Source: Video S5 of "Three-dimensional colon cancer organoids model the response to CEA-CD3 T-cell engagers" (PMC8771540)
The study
The authors grow colon cancer organoids from patients' tumours in 3D with human T cells, add antibodies that bind CEA on tumour cells and CD3 on T cells, and follow the cultures by live confocal microscopy.

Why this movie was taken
It compares two forms of 4-1BBL, a ligand for the T-cell receptor 4-1BB. One is targeted to FAP, a protein on fibroblasts; the other is untargeted (UT). Both cultures hold patient 47389 organoids (red), tumour-associated fibroblasts from the same patient (green) and preactivated T cells (blue), with 0.5 µg/ml CEA-TCB and 10 µg/ml of either 4-1BBL form. An active caspase 3 probe, marking apoptosis, is also green: it labels nuclei, whereas fibroblasts show as whole cells. After a title card, two panels run side by side; which is UT and which FAP-targeted is not certain from the frames supplied, though the title names UT first. Clock in hours, reaching 54.91 h; scale bar 100 µm.

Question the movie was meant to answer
Does targeting 4-1BBL to fibroblasts make any difference to tumour-cell apoptosis in these cultures?

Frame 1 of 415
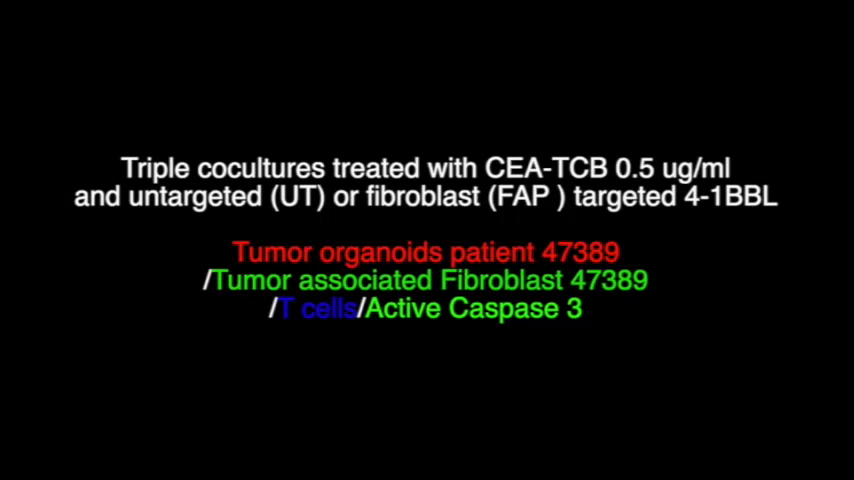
The system is a rebuilt piece of colon tumour: organoids from patient 47389, fibroblasts from the same tumour, and preactivated human T cells sharing one 3D culture. CEA-TCB binds CEA on tumour cells and CD3 on T cells, so it can engage T cells whatever their own receptors recognise. In other work, that bridge triggers release of perforin and granzymes, and the target cell activates caspase 3 and dies by apoptosis.

CD3 supplies only the first signal. 4-1BB, which T cells raise after activation, supplies costimulation that favours survival, proliferation and sustained killing, but it must be clustered to signal well. FAP-targeted 4-1BBL should gather on fibroblasts and present the ligand from their surface, making stromal cells costimulators; the untargeted form lacks that anchor and probably signals weakly. Both cultures receive CEA-TCB, so the comparison tests what the fibroblast anchor adds to tumour killing. Preactivated T cells may already kill well, which could leave little room for improvement.

This frame is the title card, so no cells are visible and their starting state is unknown. Because fibroblasts and active caspase 3 share a channel, apoptosis will have to be read from compact nuclear signal, particularly within organoids, rather than from whole fibroblast bodies.

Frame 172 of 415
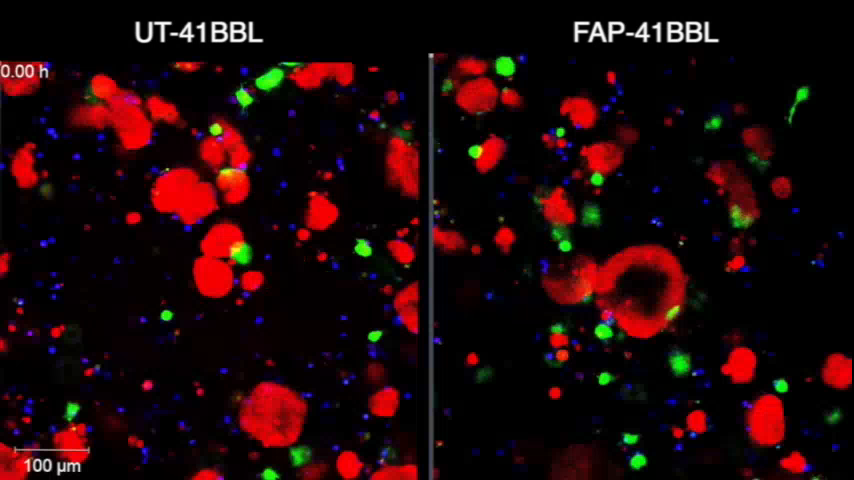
At the clock's zero, both cultures are close to their starting state: tumour, stroma and T cells share the gel, but killing is not yet widespread. The panel labels now settle which culture received UT-4-1BBL and which FAP-4-1BBL. Most organoids are compact, and one in the FAP culture has a ring-like wall around a dark centre, consistent with a polarised epithelium enclosing a lumen.

T cells are mostly scattered singly between organoids, with only a few at their edges. CEA-TCB can bridge only cells that touch, so T cells not yet at a tumour surface must first reach one. Most fibroblasts are rounded, probably because they were recently embedded and have not spread; a few already extend processes. Some touch organoids, where they could later present FAP-anchored 4-1BBL to arriving T cells.

The two fields do not start equal. The UT field holds roughly 1.7 times as many countable T cells, about 90 against 54, while the FAP field has somewhat more large fibroblast bodies. Small compact caspase-range signals are equally common, about 25 in each, so spontaneous or handling-related death looks similar at the outset. Each culture is best judged against its own start.

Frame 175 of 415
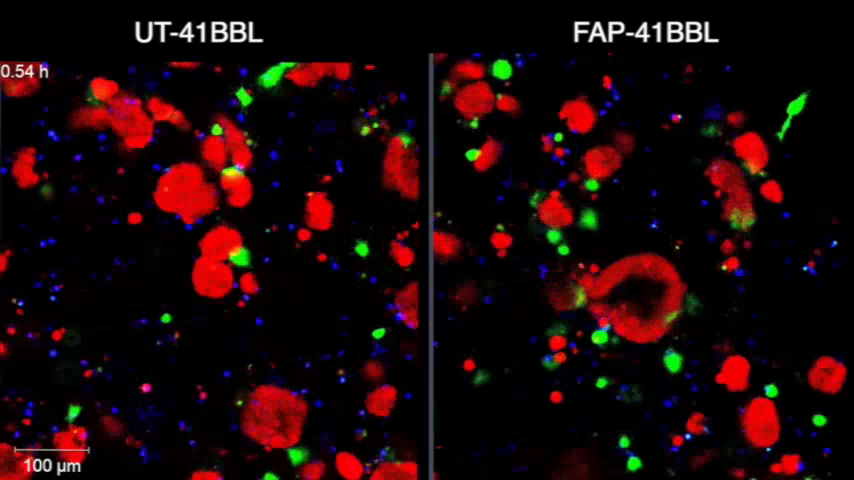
Half an hour in, both cultures remain in a quiet opening phase: T cells stay mostly dispersed between the organoids, and no organoid shows widespread caspase 3 activation. The FAP culture's gel shifts by about 9 µm in this step, which carries its cells along. In the steadier UT culture, T cells typically end only about 3 µm from where they started, so there is little sign of directed migration towards tumour yet. Those T cells already touching tumour are best placed to kill first.

A few small, compact caspase-range signals have appeared in the UT culture, near organoids and in the gap beside one. A similar dot brightens in the FAP culture on a small tumour cluster that T cells already touch. These could be early apoptotic nuclei, since preactivated T cells carry ready-made granules, but dying single cells or fragments left from setting up the culture fit equally well.

The FAP-culture fibroblast with the long process already had it at the clock's zero, so this is not new spreading. The lumen-bearing organoid there looks teardrop-shaped while its neighbour fades and others brighten, so a shifted focal plane explains this better than remodelling. Neither culture leads yet.

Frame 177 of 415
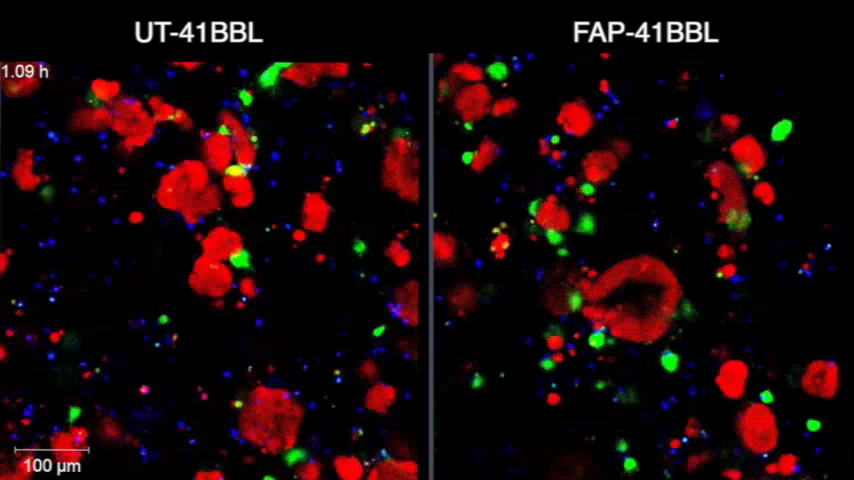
Tumour-cell death has probably begun in the FAP culture, at a very small target. A small tumour cluster near the field's inner edge, compact half an hour ago, now looks broken up and studded with caspase-range dots. Compact dots within tumour material fit apoptotic nuclei better than a fibroblast body. T-cell killing could act this fast, since preactivated cells need no priming and small clusters expose most of their cells, but no clear T-cell contact precedes the change, so spontaneous death of a stressed cluster remains possible. Larger organoids in both cultures stay largely free of such signal, and one event does not show a benefit from FAP targeting.

The FAP-culture fibroblast that had the long process is now a short oval: it has probably retracted a probing extension, or the process has left the focal plane while the gel is still shifting. In the UT culture, a bright overlap signal between organoids has become more compact, but a fibroblast pressed against tumour cells could explain it. Most T cells remain dispersed.

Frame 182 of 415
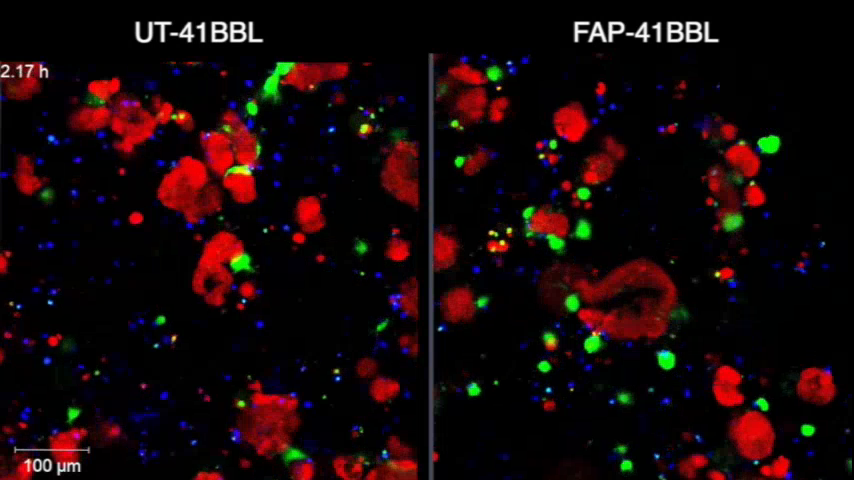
The small tumour cluster in the FAP culture is now probably being dismantled by apoptosis: its tumour signal has shrunk and its caspase-range dots have separated into scattered compact bodies. That progression strengthens the earlier death reading, although the trigger remains unclear. Below the lumen-bearing organoid, another small tumour body gains overlapping signal, either from caspase activation or from the fibroblast beside it. Small targets thus seem to fail first, probably because most of their cells are exposed.

The lumen-bearing organoid flattens as its cavity narrows, but its wall stays continuous and largely caspase-free. Meanwhile a UT organoid reveals a dark, lumen-like centre and an elongated FAP organoid fades, so gel settling or focus drift could explain much of this. T cells and a fibroblast meet at the lumen-bearing organoid's edge, a possible site for FAP-presented costimulation.

In UT, the bright overlap has thinned to a crescent between tumour lobes, favouring a flattened fibroblast over dying nuclei. Neither culture yet shows widespread killing.

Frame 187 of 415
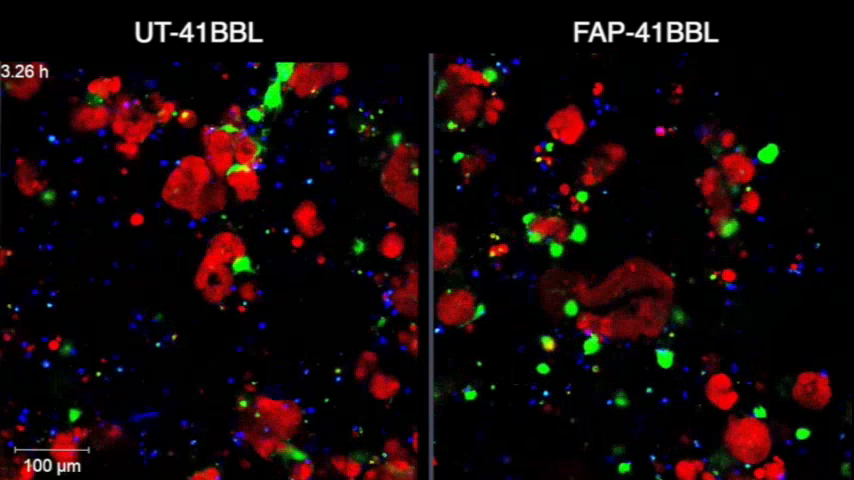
Killing still seems confined to small targets, while fibroblasts settle against tumour tissue. In the FAP culture, the body below the lumen-bearing organoid has lost about four tenths of its tumour signal since the start while its fibroblast-or-caspase signal has risen. Caspase activation could do this, but a fibroblast lay against this body from the beginning, and the gain is one smooth, rounded patch rather than dots, so that fibroblast coming into the plane as the tumour cell leaves it fits at least as well. Further inward, a fibroblast flattens into a crescent along another organoid's edge. The dismantled cluster keeps some tumour signal while its compact dots dwindle, consistent with fragments dispersing or leaving focus. Elsewhere, a compact dot separates from a small tumour cell that stays rounded and intact, so that neighbour was probably debris or a single dying cell.

T-cell signal overlaps tumour material at the lumen-bearing organoid's lower edge, suggesting contact. A nearby fibroblast carries a T-cell-range cap throughout, a possible site of 4-1BBL presentation, although the contact alone does not show signalling. The lumen narrows further without obvious wall death; partial collapse or a shifting optical section could explain it.

In UT, fine strands now trace the lobed organoid's margins, favouring fibroblast spreading over nuclear caspase signal. Neither culture shows a clear killing advantage.

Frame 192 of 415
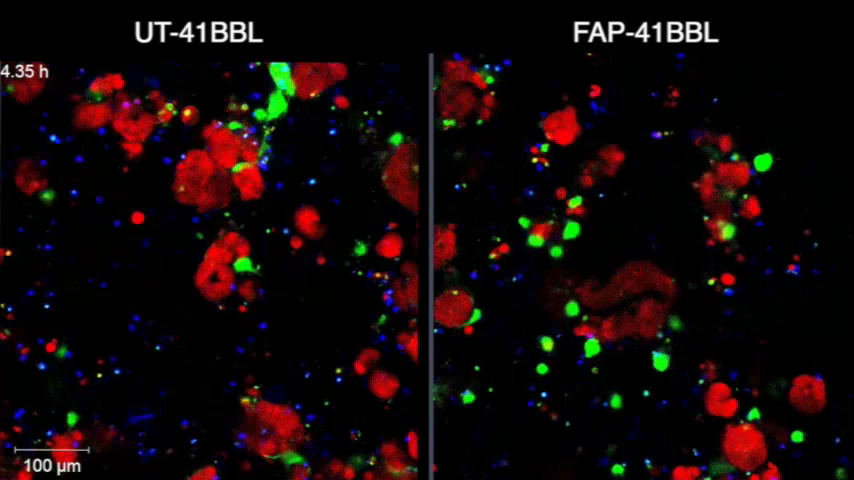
T cells hold a stromal edge in the UT culture, where tumour tissue appears to be giving way. Several lie along the fibroblast strands beside the lobed organoid; a group was already there by about 1 h and its signal has grown only modestly, so this looks more like T cells staying in place than a new wave arriving. The small round lobe next to them loses its outline and most of its tumour signal. Compact caspase-range dots appear nearby, and one small tumour body toward the inner-edge organoid breaks into dot-like overlap. CEA-TCB-driven killing fits, although a lobe leaving the focal plane could also fade. The large lobes remain intact, so exposure still seems to set the order.

In the FAP culture, a small tumour cell overlapping a T cell loses its tumour signal within one time step while the T-cell signal persists. By 4.35 h compact caspase-range dots sit right beside that T cell, which makes a kill more likely than a simple separation. The tumour cluster ringed by rounded fibroblasts also shrinks, without clear new caspase signal. The lumen-bearing organoid dims evenly, favouring focus drift over death.

T cells also overlap fibroblasts in UT, so such contact does not require FAP targeting. Small-target loss now appears in both cultures, with no clear FAP advantage.

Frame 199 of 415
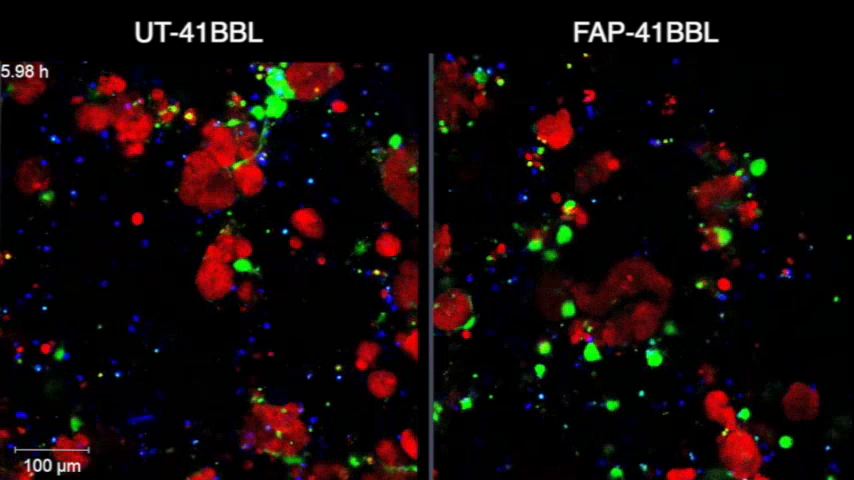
Killing may now be reaching a larger organoid in the FAP culture. Beside a rounded fibroblast at the outer edge of the multilobed organoid, compact caspase-range dots appear by 4.89 h and persist, with a T cell next to them. The neighbouring lobe then dims and grows ragged, and more dots appear along its margin. Local CEA-TCB-driven apoptosis fits, and the fibroblast is positioned to present 4-1BBL, but fibroblast fragments or a shifting focal plane could contribute.

Contact alone does not guarantee rapid death: a small rounded tumour cell stays intact for the whole interval with a T cell against it. The overlapping body below the lumen-bearing organoid has become almost purely fibroblast-range and remains whole and rounded, so it is more probably a fibroblast than a dying tumour cell. Among the fibroblasts on the opposite side, another tumour body shrinks without a clear apoptotic wave.

In UT, the crescent becomes a fine process continuous with the fibroblast strand, confirming a stromal cell reaching between lobes. Caspase-range spots now also appear inside the large lower UT organoid, which still holds its outline; dying cells shed into an internal cavity or early killing could explain them. One damaged FAP organoid is therefore suggestive, not evidence of superiority.

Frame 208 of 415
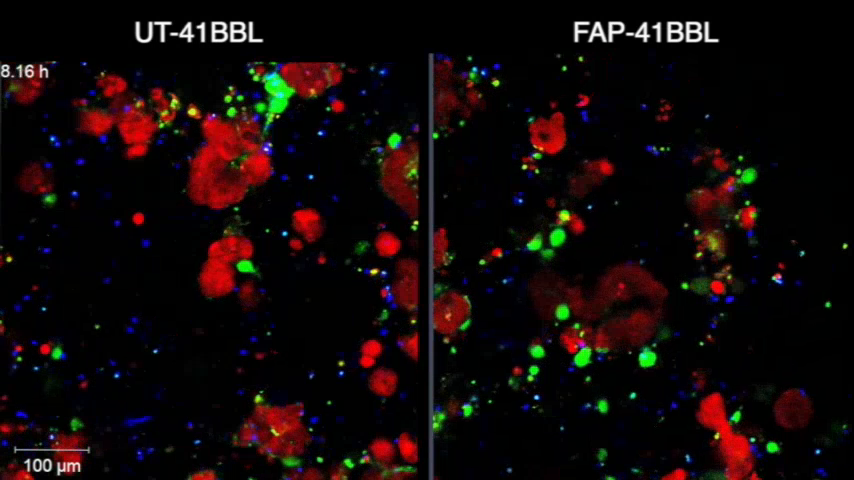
Apoptosis is probably spreading through the damaged FAP organoid. The bright cell in its lower lobe stays compact until about 7 h, then breaks into a grainy mix of tumour and caspase-range signal, with fragments below by 8.16 h. That fits lobe disintegration, though a fibroblast leaving the plane beside dying tumour cells could look similar. The rounded fibroblast at the organoid's outer edge stays whole.

Below that lobe, a broad, faintly labelled cell comes into view from about 6.5 h and by 8.16 h flanks the small round tumour cell on both sides. It is probably a flattened fibroblast, and with T cells against the same tumour cell it makes the three-way contact that FAP-anchored 4-1BBL is meant to exploit. The tumour cell nevertheless stays round, so contact does not yet bring prompt death. The lumen-bearing organoid remains continuous and largely caspase-free.

UT cultures are not spared: a tumour body in the upper cluster becomes studded with caspase-range dots, and an organoid at the field's inner edge gains internal overlap signal. The process between UT lobes fades to traces as the surrounding organoid shows a clearer dark centre, so a changed optical section is as likely as retraction. Damage now reaches tumour tissue in both cultures, without a clear FAP advantage.

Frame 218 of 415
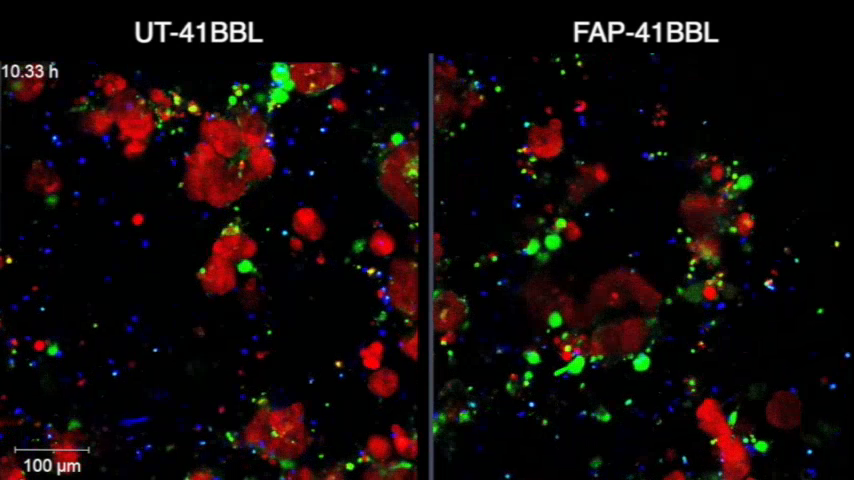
Apoptosis is now breaking up the tumour body tucked under the FAP culture's lumen-bearing organoid. It is still a grainy mass at 8.70 h, but by 9.24 h it has split into separate tumour pieces with compact caspase-range dots between them. T-cell signal overlaps its edge before and after the split, which fits a CEA-TCB-driven kill. The adjoining fibroblast later extends a blunt process, so this stromal cell is alive and beginning to spread or migrate. It could present FAP-anchored 4-1BBL here, though costimulation itself is not visible.

A faint rim with fine dots builds along that organoid's lower margin while both walls hold, probably fibroblast spreading or early apoptosis at the surface. In the damaged organoid, more compact bodies collect beneath the failing lobe, suggesting shed apoptotic fragments. Some now lie against the small round tumour cell, which is still intact.

In UT, the inner-edge organoid is building a cluster of caspase-range spots in its interior, and the large lower organoid keeps internal spots of its own. Death there is not confined to exposed edges; apoptotic cells collecting in an internal cavity would look the same. Signal also strengthens at the top of the central small organoid. Death advances in both cultures, so a FAP benefit remains unproven.

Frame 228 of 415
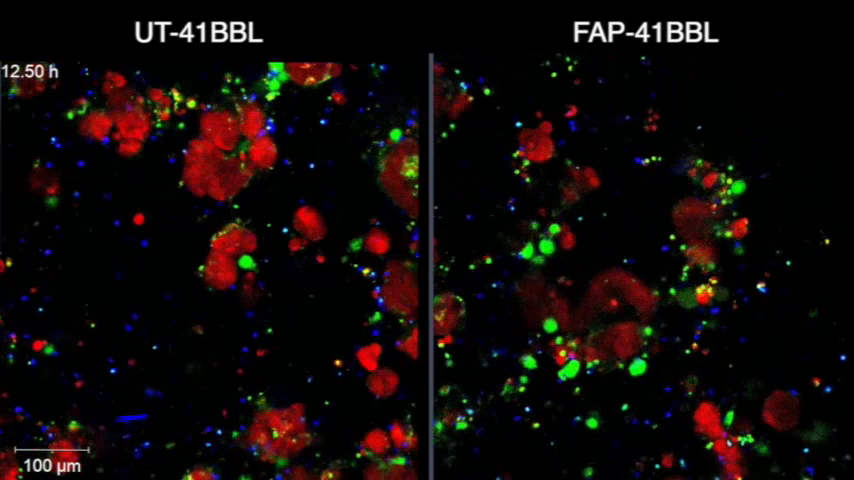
Tumour killing is now visible at a large FAP-culture target as well as small ones. T-cell signal and compact caspase-range bodies gather at the waist of the dumbbell-shaped organoid away from the lumen-bearing one, and the waist narrows and begins to break. The round organoid beside it does not dim, which favours CEA-TCB-driven killing over a simple focal shift.

Long contact may also be costing one cell its life. The small tumour cell below the damaged organoid, intact for hours beside T cells and a flattened fibroblast, carries bright caspase-range overlap by 12.50 h. Delayed apoptosis fits, though dots already lying above it could have shifted onto it. The damaged lobe loses some grainy overlap, probably as fragments disperse or leave focus. The fibroblast below the lumen-bearing organoid keeps its blunt process until 11.96 h, then appears compact.

In UT, the inner-edge organoid's internal caspase-range cluster roughly doubles, so a large organoid is probably losing cells there too. The compact cap on the central small organoid spreads into a thin, ragged arc while the tumour beneath stays smooth, favouring a fibroblast spreading or surface debris. T cells remain beside the lobed organoid, whose lobes hold. FAP targeting still shows no clear advantage.

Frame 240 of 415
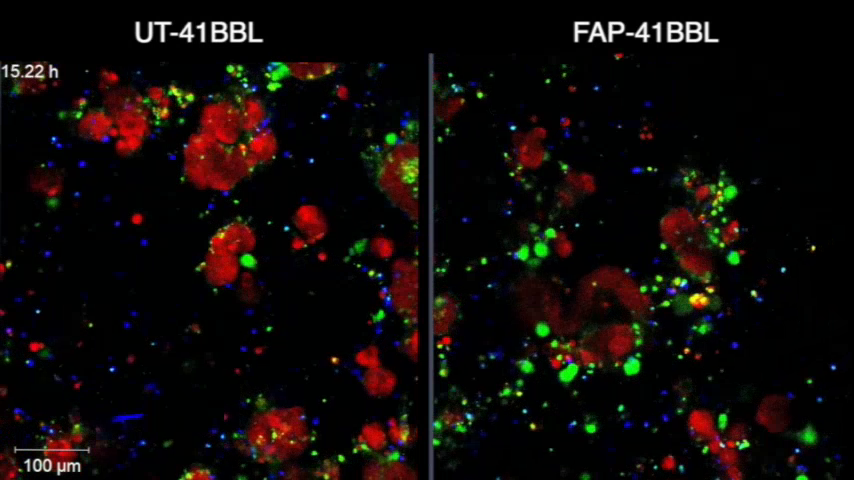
The small tumour cell below the FAP culture's damaged organoid is now probably dying. Its caspase-range overlap, a cap at 12.50 h, grows through the next hours and resolves into several bright bodies, leaving little purely tumour-labelled material by 15.22 h. That sequence fits nuclear fragmentation better than drifting debris and strengthens the delayed-kill reading, though T-cell contact alone does not prove CEA-TCB caused it.

The dumbbell-shaped organoid comes apart at its waist into separate, dimmer pieces, with T-cell signal and caspase-range bodies among them, while the round organoid beside it keeps its outline. Compact dots also multiply around the top and outer side of the damaged organoid and along the lumen-bearing organoid's outer lower margin, where the wall stays continuous. Surface apoptosis is likely, but the probe would also mark dying T cells or fibroblasts. The damaged organoid's lower lobe looks smoother and more coherent at 15.22 h, so some of its earlier loss was probably focal.

UT shows comparable internal death: the inner-edge organoid's core is now packed with caspase-range bodies, and spots persist inside the lower one. The other large UT organoids hold. FAP-culture deaths break tumour bodies apart, whereas UT signal mostly sits inside organoids that keep their outlines, which does not yet establish a targeting benefit.

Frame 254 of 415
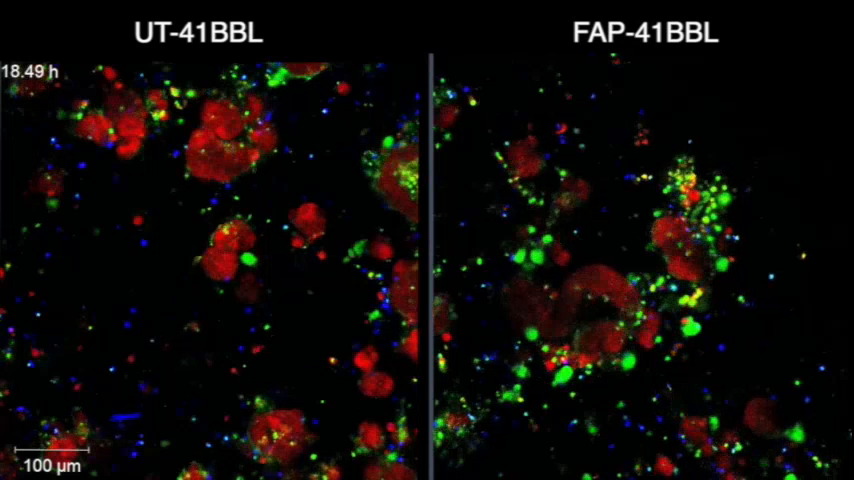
Apoptosis is probably building into a sustained focus at the top and outer side of the FAP culture's damaged organoid. Compact caspase-range bodies accumulate there over the three hours, and from about 17.4 h the uppermost ones increasingly overlap tumour signal around a surviving fragment. This favours dying tumour cells over fibroblasts alone, although dying T cells may contribute. The organoid's two main lobes stay coherent with only scattered internal dots. Below them, the small tumour cell's bright fragments separate and rearrange without recovering, consistent with late apoptosis.

It is not the only focus. The former dumbbell-shaped organoid loses over a third of its remaining area and dims among T cells and caspase-range bodies while its round neighbour holds, so killing explains this better than focus alone. A second caspase-rich patch surrounds tumour material at the field's lower inner corner. Dots line the outer wall of the lumen-bearing organoid, which holds; a tumour body emerging beside it from 17.4 h is probably a change of optical section.

In UT, the inner-edge organoid's dense internal cluster reaches about its greatest extent, and the upper cluster carries more overlap; other large organoids change little. Both cultures now contain a strong death focus, but tumour bodies are being lost at more sites with FAP targeting.

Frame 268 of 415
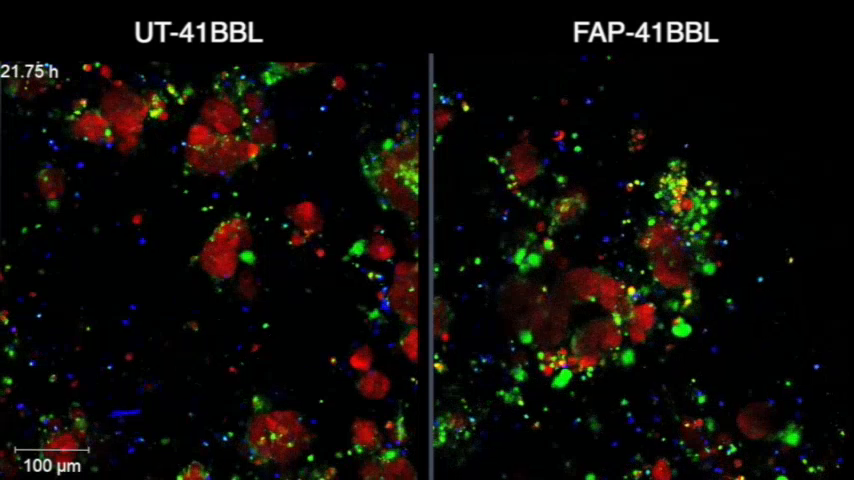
Apoptosis is probably moving from the surface into the FAP culture's damaged organoid. Its upper lobe loses its smooth outline from about 20 h, and by 21.75 h both lobes are dimmer and grainy, with overlap dots along the inner edge. The bright tumour fragment in the caspase-rich focus above also shrinks. A shifting optical section may contribute, but this loss beside a persistent death focus favours tumour breakdown.

The dumbbell-shaped organoid has meanwhile been reduced to a few separate tumour pieces, some with overlapping caspase-range signal, among T cells; the round organoid beside it is still whole. The lumen-bearing organoid is now under attack at one shoulder. Bright bodies combining tumour and caspase-range signal appear there by 21.20 h, next to T cells already in that gap, and the wall becomes uneven, though much of it persists. A smaller tumour body above it turns grainy with overlap, either dying or covered by its neighbouring fibroblast.

In UT, the inner-edge organoid still has a dense caspase-range core, with a hazy fibroblast-like rim growing around it. Most other organoids change shape only modestly and stay coherent. Tumour loss now leans toward FAP targeting at several sites, although the fields began with different stroma and T-cell numbers.

